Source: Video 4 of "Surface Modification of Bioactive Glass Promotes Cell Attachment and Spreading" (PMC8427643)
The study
The authors culture mouse embryonic fibroblasts (MEF) on two bioactive glasses, silicate-based S53P4 and phosphate-based Sr50. Each is used untreated, washed in basic buffer and silanized (WBS), or WBS and then coated with fibronectin. They compare how the cells behave on each surface, with borosilicate coverslips as controls.

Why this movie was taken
It is the untreated Sr50 condition (label "Sr50" in the frames; file order agrees). The glass discs were mechanically polished. Cells were detached with trypsin, put on the glass in serum-containing medium and left for 2 h at 37 °C before filming. Single panel, transmitted light (looks like phase contrast), no fluorescent marker, EVOS FL Auto microscope, 20× objective. Filming lasted 12 h; the file has 35 frames, so about 20 min apart if evenly spaced (interval not stated, no printed clock). Scale bar 50 µm.

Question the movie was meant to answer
How do fibroblasts behave on untreated Sr50 glass over 12 h, in shape, attachment, movement and division?

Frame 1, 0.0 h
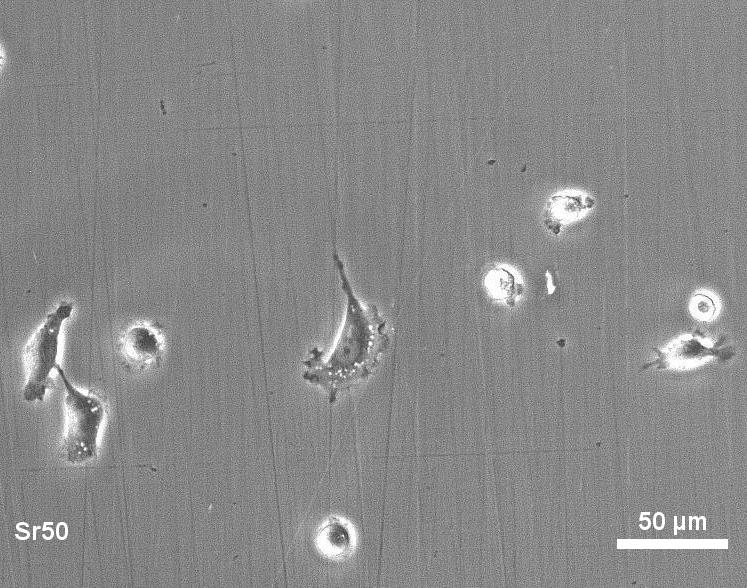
Mouse embryonic fibroblasts are rebuilding their grip on a new surface about two hours after trypsin cut their old attachments. Normally, fibronectin and vitronectin from serum adsorb to the glass and integrins bind them. Actin polymerization then pushes out thin lamellae, while adhesions linked to actomyosin let the cell flatten, pull and crawl. Sr50 is a phosphate glass that can dissolve and release ions, so both its protein layer and its surface chemistry may be changing beneath the cells. The movie tests whether untreated Sr50 supports lasting adhesion, migration and division, and the fine polishing grooves might also guide movement.

The population is sparse and at mixed stages of spreading. The central fibroblast is the most advanced: it has flattened into a crescent with a broad, ruffled margin and one long tapered process, a polarized shape suggesting a front and a tail. Two elongated neighbours touch through a thin process. Other cells remain tall and rounded, hence their bright phase halos, though several have begun pushing short, lobed protrusions onto the glass, and one extends finger-like processes from opposite ends. Roundness here most likely reflects incomplete spreading, but poor adhesion, mitosis or dying cells cannot be excluded from one frame.

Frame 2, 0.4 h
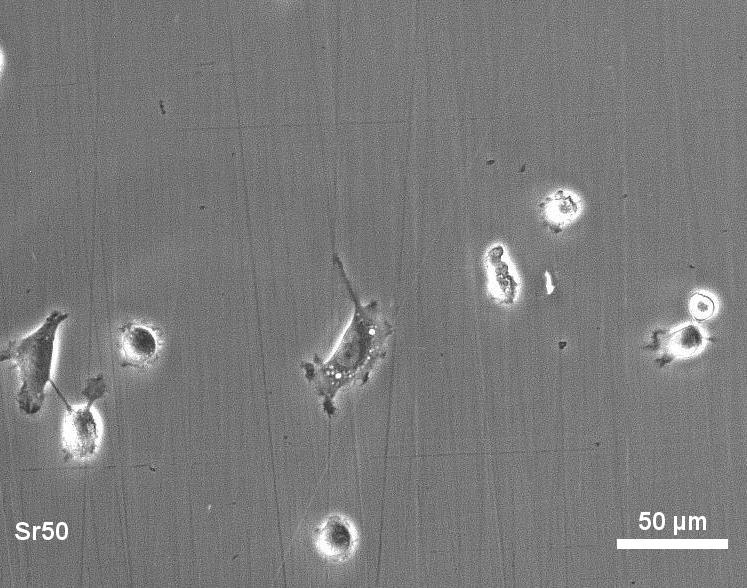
The fibroblasts are remodelling their grip rather than steadily flattening: protrusion and retraction run side by side within about 20 minutes. In the touching pair, the upper cell spreads further, widening its lower end and sending a new process outward. Its partner does the opposite, contracting into a tall, bright-haloed body while keeping the thin link to its neighbour and planting a new fan-shaped lamella on a narrow stalk. That pattern suggests actomyosin tension overcame many of its adhesions while actin polymerization continued at one site. Active protrusion makes mitotic rounding or death less likely.

The central cell loses much of its broad ruffled margin, yet its tail tip stays anchored. Of the right-hand rounded cells, one elongates and another pulls in its lobes, while the cell with opposed processes now protrudes mostly from one side. Adhesions are therefore forming but many seem short-lived, perhaps because the protein layer on Sr50 holds them weakly, although early spreading on other surfaces also fluctuates.

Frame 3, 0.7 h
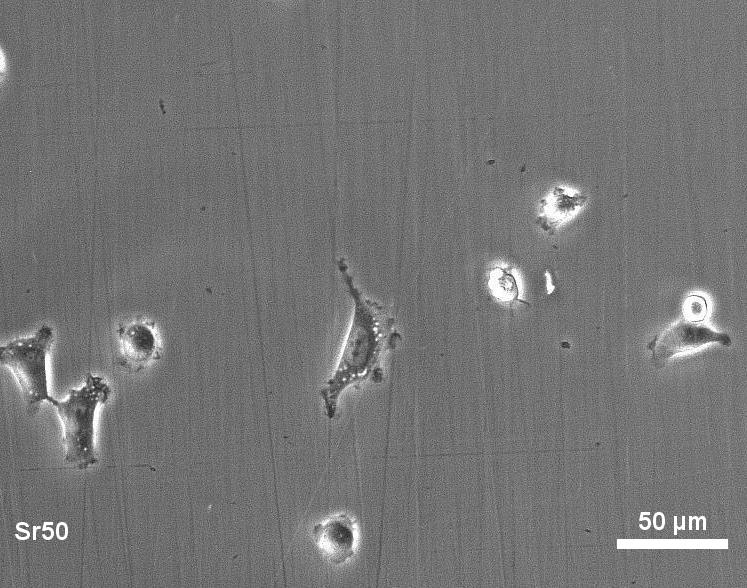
Spreading wins in some cells over these roughly 20 minutes. In the touching pair, the partner that had rounded up flattens again: its body fills out toward the stalked lamella, while its opposite end is planted on the glass. That small lamella probably held on as a foothold, letting new actin-driven protrusion and fresh integrin adhesions rebuild the footprint. Concave sides between the corners suggest actomyosin pulling against discrete anchors. Its neighbour's lower end narrows to a point at their shortened link, so tension may pass between them.

The far-right cell also flattens, replacing its fingers with a broad body and a stout process on the opposite side. The shorter cell beside the centre does the reverse, rounding up around one thin process, and the central fibroblast narrows. Two rounded cells barely change. Rounding on Sr50 is thus reversible in at least one cell, and adhesion is uneven rather than uniformly failing. The far-right cell lies across the polishing grooves, which weakens the case for strong guidance.

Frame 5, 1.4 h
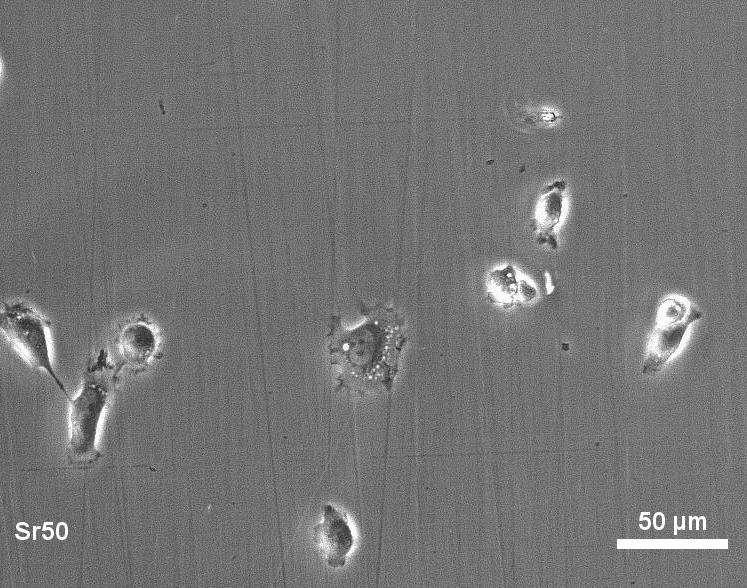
The central fibroblast trades polarity for all-round spreading. It draws in its long tail over about 40 minutes while its opposite end broadens, and it finishes flat, with a ragged lamella around most of its edge and its nucleus clearly visible. Rear adhesions probably released under actomyosin tension while Rac-driven actin assembly spread around the margin, so losing the tail is not a loss of grip.

In the touching pair, the upper cell rounds up and then elongates again, keeping a thin link that it draws out longer. Its partner stays planted and extends ragged protrusions toward the neighbouring rounded cell. The bottom cell, unchanged until now, finally elongates with a foothold at each end, as does the upper right cell. Both lie roughly along the polishing grooves, making some guidance more plausible than I suggested earlier.

The far-right cell shortens and pivots, and the round body beside it shifts too, suggesting it is held more by the cell than by the glass. The shorter cell gains a side lobe: a protrusion, bleb or second cell, but not clear evidence of division.

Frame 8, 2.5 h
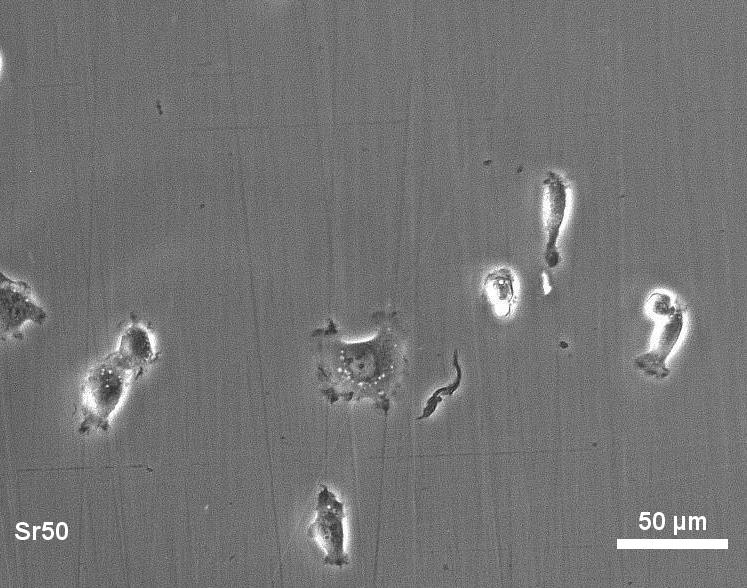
The left-hand pair loses its mechanical link, and both cells contract, then begin spreading again. The thread still joins them at 1.8 h, while the partner's lower end is broadly planted. By 2.1 h the thread is gone, leaving only a short remnant on the upper cell, and both bodies are round. The partner's lower foothold has let go and its body has pulled toward the rounded neighbour. Actomyosin tension probably outpulled weak adhesions, though whether the link or the foothold failed first is unresolved. By 2.5 h the partner has planted new feet and presses against that neighbour, while the upper cell has become angular; such quick respreading without division argues against mitosis.

The central fibroblast stays flat, with a deepening concave edge between ragged corner anchors, suggesting contractile arcs. The upper right cell steadily lengthens along the grooves, from about 30 to 42 µm, and the far-right cell plants a fan-shaped foot. The shorter cell's side lobe disappears as it rounds up, making division there unlikely.

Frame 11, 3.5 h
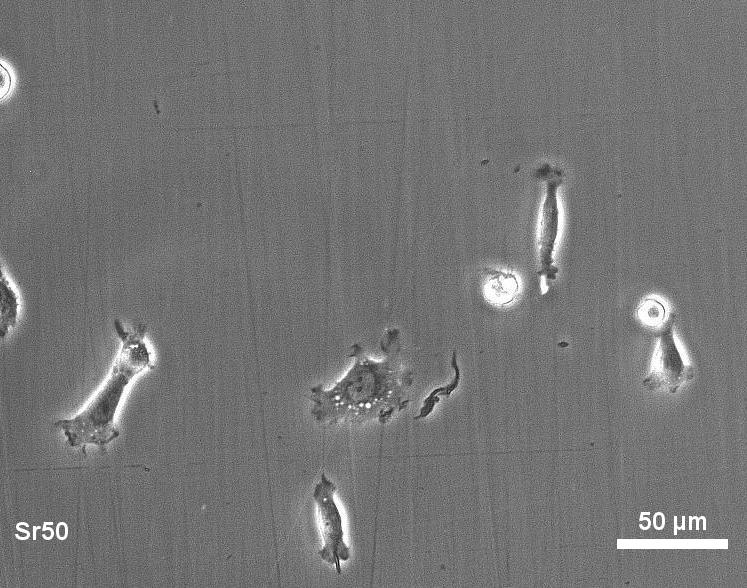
The far-right cell passes through another full cycle of losing and rebuilding its grip. Its fan-shaped foot narrows by 2.8 h and the cell is round at 3.2 h. By 3.5 h it has a broad new lamella and a thin tail, so spreading recovers within about 20 minutes, probably as actin assembly forms new adhesions. The neighbouring round body stays put even when the cell separates from it, so my idea that the cell alone held it now looks wrong.

The upper right cell is steadier: ragged lamellae fork at both ends as it stretches along the grooves to nearly 50 µm, its slender body suggesting tension between two footholds. The left partner and its rounded neighbour now form one long, tense shape, with a wide lower lamella and processes at the upper end; their boundary is unclear, but fusion is not shown. The central fibroblast releases one corner while its body and nucleus shift roughly 10 µm away from the concave edge, a slow crawl. The shorter cell remains round, and no cell divides.

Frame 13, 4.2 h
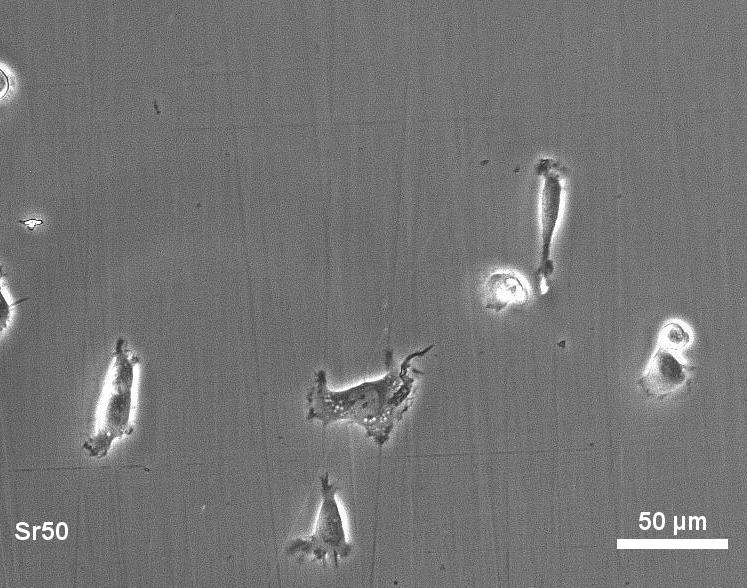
The fibroblasts are pulling on whatever they touch, which exposes how firmly each object is held. The central cell widens between ragged corners, with taut concave edges above and below, probably contractile actin arcs. Its margin reaches a loose dark strand, likely debris, that lay still at 3.9 h; by 4.2 h the strand has swung inward about 10 µm against the cell, which suggests that it adhered and was carried by retrograde actin flow.

The far-right cell draws in its tail and broadens, and the round body it touches moves about 15 µm with it. That revives the idea I dropped at 3.5 h: the cell can drag this body once they are in contact.

The left-hand partners lose their wide lower lamella after 3.9 h and narrow together, still showing two dark bodies, which argues against fusion. The bottom cell grows a fan across the grooves, the upper right cell's lower end thins into a tail, and the long-rounded shorter cell begins respreading. No cell divides.

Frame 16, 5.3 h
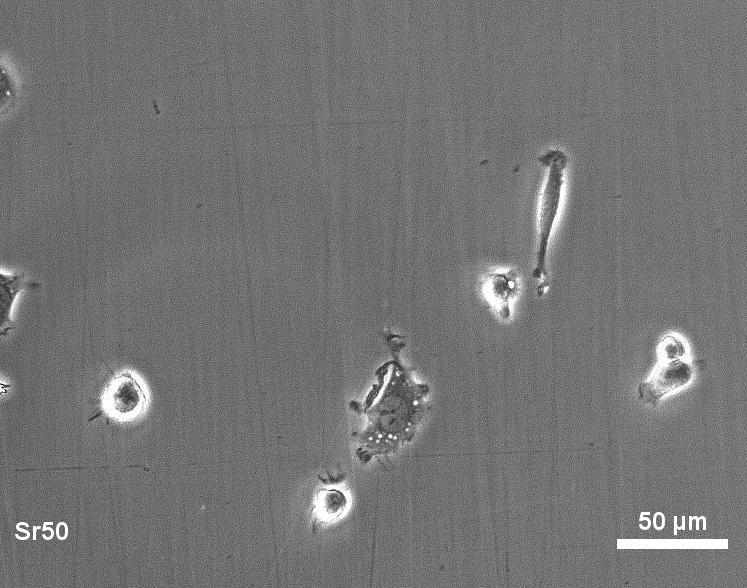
The fibroblasts show that elongation on Sr50 does not secure a stable grip. The left-hand pair stretches its lower foot at 4.6 h, contracts by 4.9 h with that foot left on a thin stalk, and is one bright round body by 5.3 h, with only fine processes, probably retraction fibres. Two dark bodies are no longer distinguishable, so my argument against fusion is weaker: overlap, fusion or one binucleate cell are all possible. The bottom cell draws in its fan, then rounds within about 20 minutes toward its surviving upper foothold. Actomyosin tension probably outpulled weak adhesions in both, though mitotic rounding is possible; no division is visible.

The central fibroblast narrows its left arm into a tail and releases it by 4.9 h, leaving a faint trace, yet stays flat with a clear nucleus. The debris strand moves further over it, supporting retrograde transport. The upper right cell keeps its fan-and-tail shape, the shorter cell's respreading fails, and a rounded cell at the upper left flattens.

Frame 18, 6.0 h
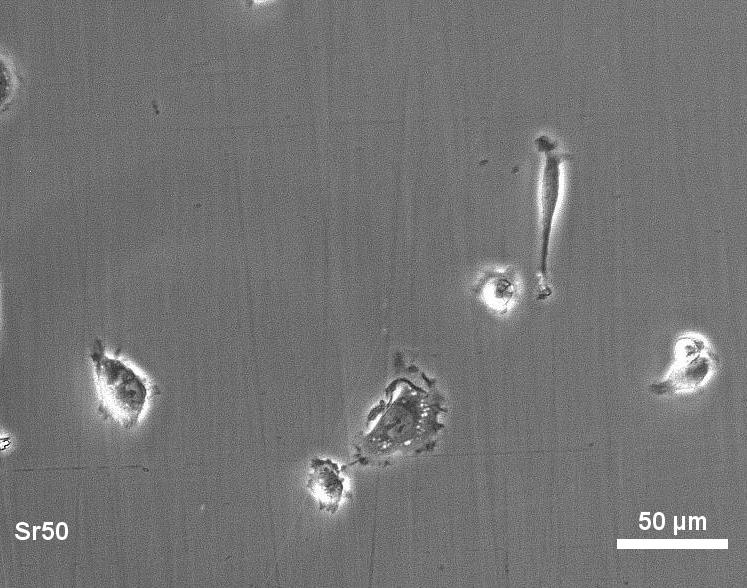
The two cells that had just rounded up recover without dividing, which argues against the mitotic rounding I left open at 5.3 h. The left-hand body pushes out lobes at 5.6 h, then by 6.0 h flattens into a tapered spindle with one pointed foot. Two dark bodies are visible inside it again at both times, probably the nuclei of the two original cells, so neither seems to have detached. It spreads as a single unit, but overlap and fusion still cannot be separated. The bottom cell sprouts short processes, moves about 9 µm toward the central fibroblast and flattens, with a thin process now reaching that cell's nearest corner.

The far-right cell repeats its cycle, losing its foot by 5.6 h and extending a narrower one by 6.0 h. Actin protrusion is thus intact, and what seems short-lived is adhesion under contractile load.

The central fibroblast drops its upper process, then renews ragged lamellae there and along the side away from the debris, shifting several micrometres. The upper right cell advances its front foot about 5–7 µm along the grooves while its tail stays anchored, narrowing the fan to a stalked pad. The shorter cell withdraws its side lobe but stays compact.

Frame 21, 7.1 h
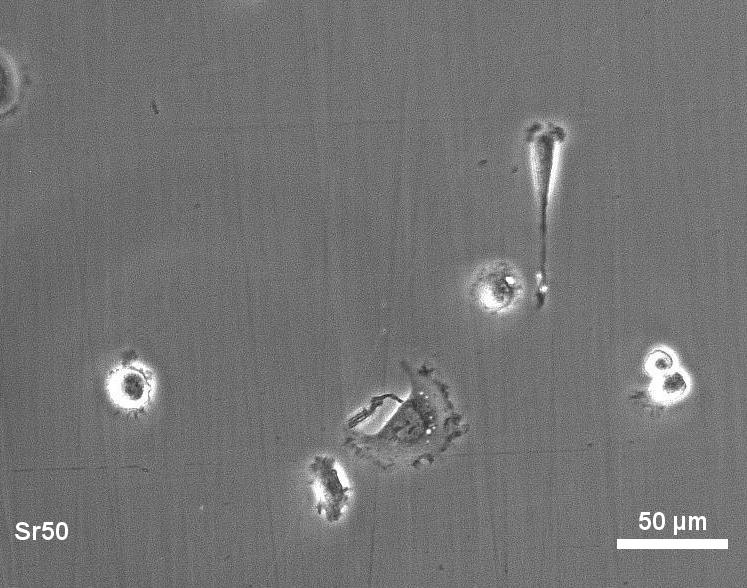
Similar protrusive activity gives opposite outcomes depending on whether the anchors hold. The upper right cell broadens its stalked front pad into a two-lobed lamella, and its body shifts toward it. The rear holds, its tip even creeping about 4 µm backward, and thins into a thread, so the cell lengthens from about 75 to over 80 µm. Adhesion at both ends is evidently strong enough to bear tension, but poor rear release probably limits migration.

The shorter cell, compact until now, begins to spread evenly in all directions. From about 6.4 h a thin, ruffled lamella appears around its raised centre; its footprint grows by about a fifth and its bright halo weakens, as expected of a flattening cell. Slow spreading on Sr50 is therefore possible without repeated retraction.

The far-right cell stretches between opposed feet by 6.7 h, then loses the upper one and snaps round by 7.1 h, recoiling toward faint remnants of the lower foot. The attached round body shifts with it. This doublet is not a division, since that body was there before. The left-hand cell or pair is round again by 6.4 h, so its recovery was brief.

The central fibroblast advances its outer lamella about 10 µm while its concave edge pulls away from the debris strand, so the inward transport I inferred has not continued. The bottom cell loses contact with it and elongates roughly along the grooves.

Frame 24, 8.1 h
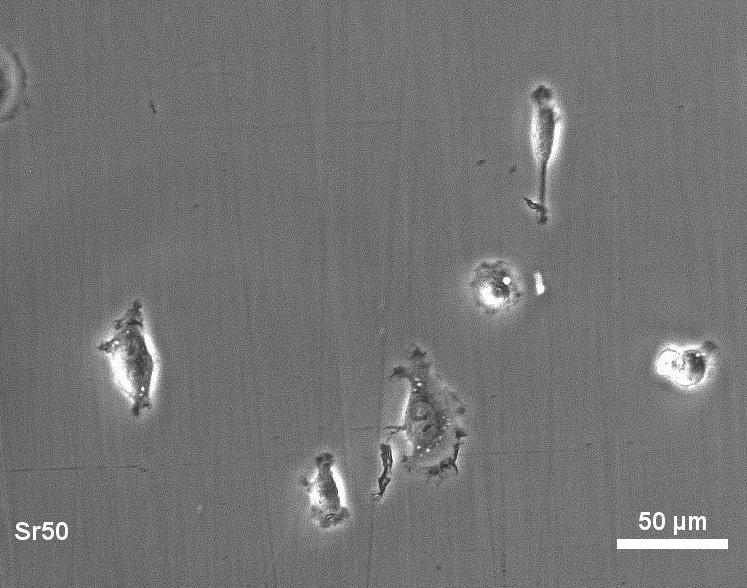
The upper right cell's front pulls ahead until its rear gives way. Over about 40 minutes the two-lobed pad narrows and advances roughly 10 µm while the tail holds, stretching the cell past 90 µm. Between 7.8 and 8.1 h the tail tip snaps forward about 40 µm and the front gains several micrometres more. Actomyosin tension probably broke the rear adhesions, so slow rear release delayed migration, as I suggested at 7.1 h, but did not block it. The bright particle left behind is not torn-off cell: it lay on the glass before the tail grew over it.

The shorter cell keeps spreading. Its thin lamella now circles a smaller raised centre, with no loss of ground, so its adhesions are holding on all sides.

The left-hand cell or pair sprouts upper processes at 7.4 h and flattens into a 50 µm spindle by 8.1 h, again without dividing. The far-right cell respreads between two feet by 7.8 h, then contracts back against its attached round body.

The central fibroblast stretches its left arm onto a stalk and withdraws it to a fine fibre, probably a retraction fibre, becoming longer along the grooves. The debris strand shifts past that arm, so cell forces still move it. The bottom cell holds both feet.

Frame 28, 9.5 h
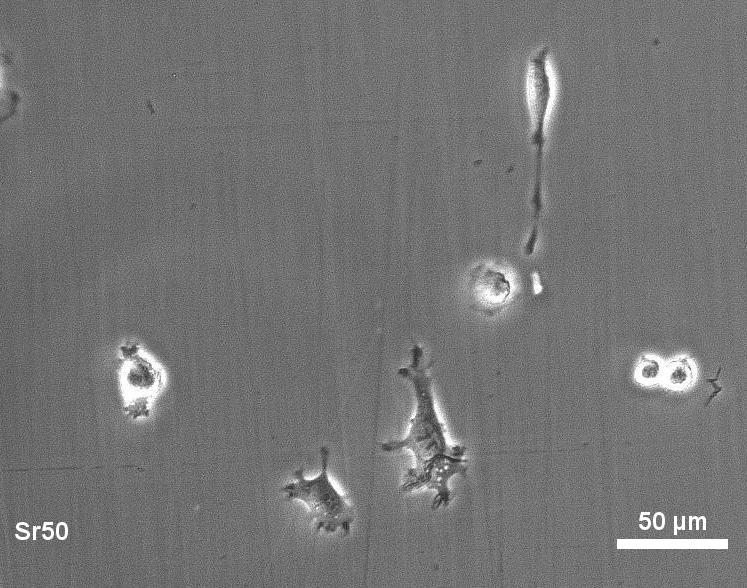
The upper right cell shows that releasing its rear did not commit it to crawling one way. Its front advances about 17 µm along the grooves, but the tail tip also regrows about 13 µm backward, mostly by 8.8 h, then holds. The cell restretches from about 62 to 92 µm, so the rear can protrude and re-anchor, probably through local actin assembly.

The central fibroblast gathers the debris strand by 8.5 h, and dark strands later cross its lower end. This revives the retrograde transport I doubted at 7.1 h. It narrows into a longer shape with splayed feet, while the bottom cell spreads between several corners with taut concave edges. The shorter cell keeps its lamella all round, scalloped in places between small dark pads, and holds its ground.

The left-hand cell or pair rounds up by 8.8 h, then extends opposite lobes by 9.5 h. The far-right cell loses its foot, ending as two similar round bodies; both were distinct at 8.5 h, so separation is likelier than division.

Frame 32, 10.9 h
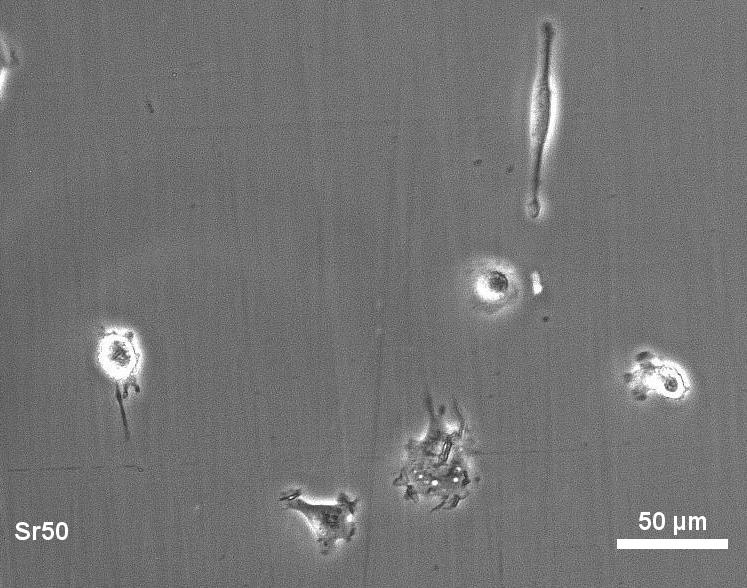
Some fibroblasts still spread readily but lose their grip one anchor at a time, and the left-hand cell or pair shows the cycle most clearly. It flattens by 9.9 h, becomes a broad-fronted teardrop by 10.6 h, then rounds up by 10.9 h. A straight fibre about 20 µm long runs back to its former lower foot, probably a retraction fibre. Cortical contraction can thus pull the body away while part of an adhesion holds, and local attachment is not enough to keep that cell flat.

The upper right cell's rear releases between 10.2 and 10.6 h and its front gains about 11 µm along the grooves, mostly after that release. Its body, however, settles back midway between the tips, so this is repositioning rather than clean forward crawling.

The central fibroblast pulls in its long arm, shortening from about 73 to 52 µm, and its nucleus is obscured by dark rods and bright granules: gathered debris, ruffles or stress are all possible. One of the far-right bodies sprouts lobes after 10.2 h, so it is alive. The bottom cell keeps taut edges and the shorter cell keeps its surrounding lamella, so other cells hold their shape. No division is visible.

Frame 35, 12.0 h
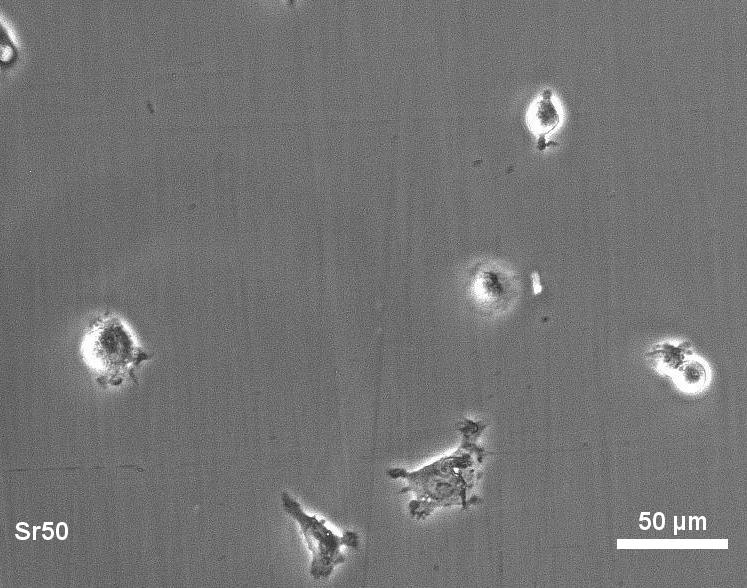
The upper right fibroblast, elongated for most of the movie, loses its long shape abruptly. It still spans about 85 µm at 11.6 h, but by 12.0 h it is a bright rounded body under 30 µm long with a short stub at each end. The body stays near its former midpoint, so both anchors released within about 20 minutes, probably under actomyosin tension. Mitotic rounding is possible, but the film ends before that can be tested.

The central fibroblast instead respreads between new corners, with a taut concave edge, so it is alive and contractile despite the dark rods over it. The bottom cell keeps its upper foothold while its other feet shift roughly 11–18 µm. The shorter cell is still ringed by the thin lamella it has held for over five hours. The left-hand cell or pair loses its fibre by 11.3 h, stays round, then sprouts short processes.

The far-right bodies form one teardrop at 11.3 h, then look double again, more likely overlapping than dividing. No clear division appears in 12 hours. Protrusion persists on Sr50, while lasting adhesion is uneven: some cells stay spread and others keep losing their grip.

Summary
Fibroblasts spread by pushing out actin-driven lamellae, binding surface proteins through integrins and pulling with actomyosin; none of these molecules is labelled here. On untreated Sr50, protrusion continued for 12 h, but many anchors failed under load. The central cell drew in its tail and spread all round by 1.4 h. It stayed mostly flat and crawled, ending roughly 75 µm from its start. The upper right cell stretched along the grooves from about 30 µm to over 90 µm, snapped its rear forward at 8.1 h, regrew it by 9.5 h and rounded up at 12.0 h. The left partner broke its link at 2.1 h, joined its rounded neighbour and became one round body by 5.3 h. It respread at 6.0, 8.1 and 9.9 h, rounding up after each. The bottom cell rounded at 5.3 h but ended with several feet. The far-right cell cycled repeatedly. The shorter cell stayed compact for about six hours, then spread evenly and kept a thin lamella all round to the end.

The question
Partly answered. Fibroblasts attach to untreated Sr50 and protrude throughout, but spreading is slow and uneven. Some cells lose footholds repeatedly; others stay spread for hours, including the central cell, the bottom cell after 6.0 h and the shorter cell after about 6.4 h. No followed cell clearly floats away. Movement is uneven too: the central cell travels farthest, the upper right cell moves about 40 µm, and others oscillate nearly in place. No clear division appears, but about ten cells over 12 h, some only partly in view, is too small a sample to show that division is blocked, and the final rounding cannot be followed.

In the companion movies of washed and silanized Sr50, with and without fibronectin, most cells are already flat in the first frame. That fits weaker early adhesion on the untreated glass, but each condition is one small field. Poor early fibroblast attachment and limited protein adsorption are also reported for related untreated phosphate glass (PMC8441970). This movie alone cannot separate surface chemistry, protein layer, released ions and polishing.

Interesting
1. Two left-hand cells became one body by 5.3 h and then respread as a unit. Rounded, it measures about 24–26 µm across, against about 21 µm for most single rounded cells, and two dark bodies reappear inside it at 5.6 and 6.0 h, so both cells' contents were probably kept. Overlap or fusion could explain this. Entosis, one cell entering another, follows detachment in epithelial cancer cells and uses cadherin contacts (PMC12524069), so it is a weaker guess here. Mixing cells with two membrane labels plus a nuclear dye, imaged in z-stacks, would separate these.

2. Spread cells often hold on by small dark pads at their corners, with taut concave edges between (8.1 and 12.0 h), while the shorter cell spreads evenly on the same glass. The glass may offer only patchy adhesive sites, or cells may strengthen only a few adhesions. I am confident of the shapes, not the cause. Paxillin imaging with labelled fibronectin, and traction measurements on compliant substrates with matched ligand patches, would test this.

3. The central cell moved and probably gathered dark strands (4.2 and 8.5 h onward). They could be debris, glass-derived precipitate or peeled protein layer. Displacement near the cell is fairly clear; their identity is unknown. Fibronectin staining, elemental analysis and cell-free glass in the same medium would identify them, and actin or myosin inhibition would test transport.

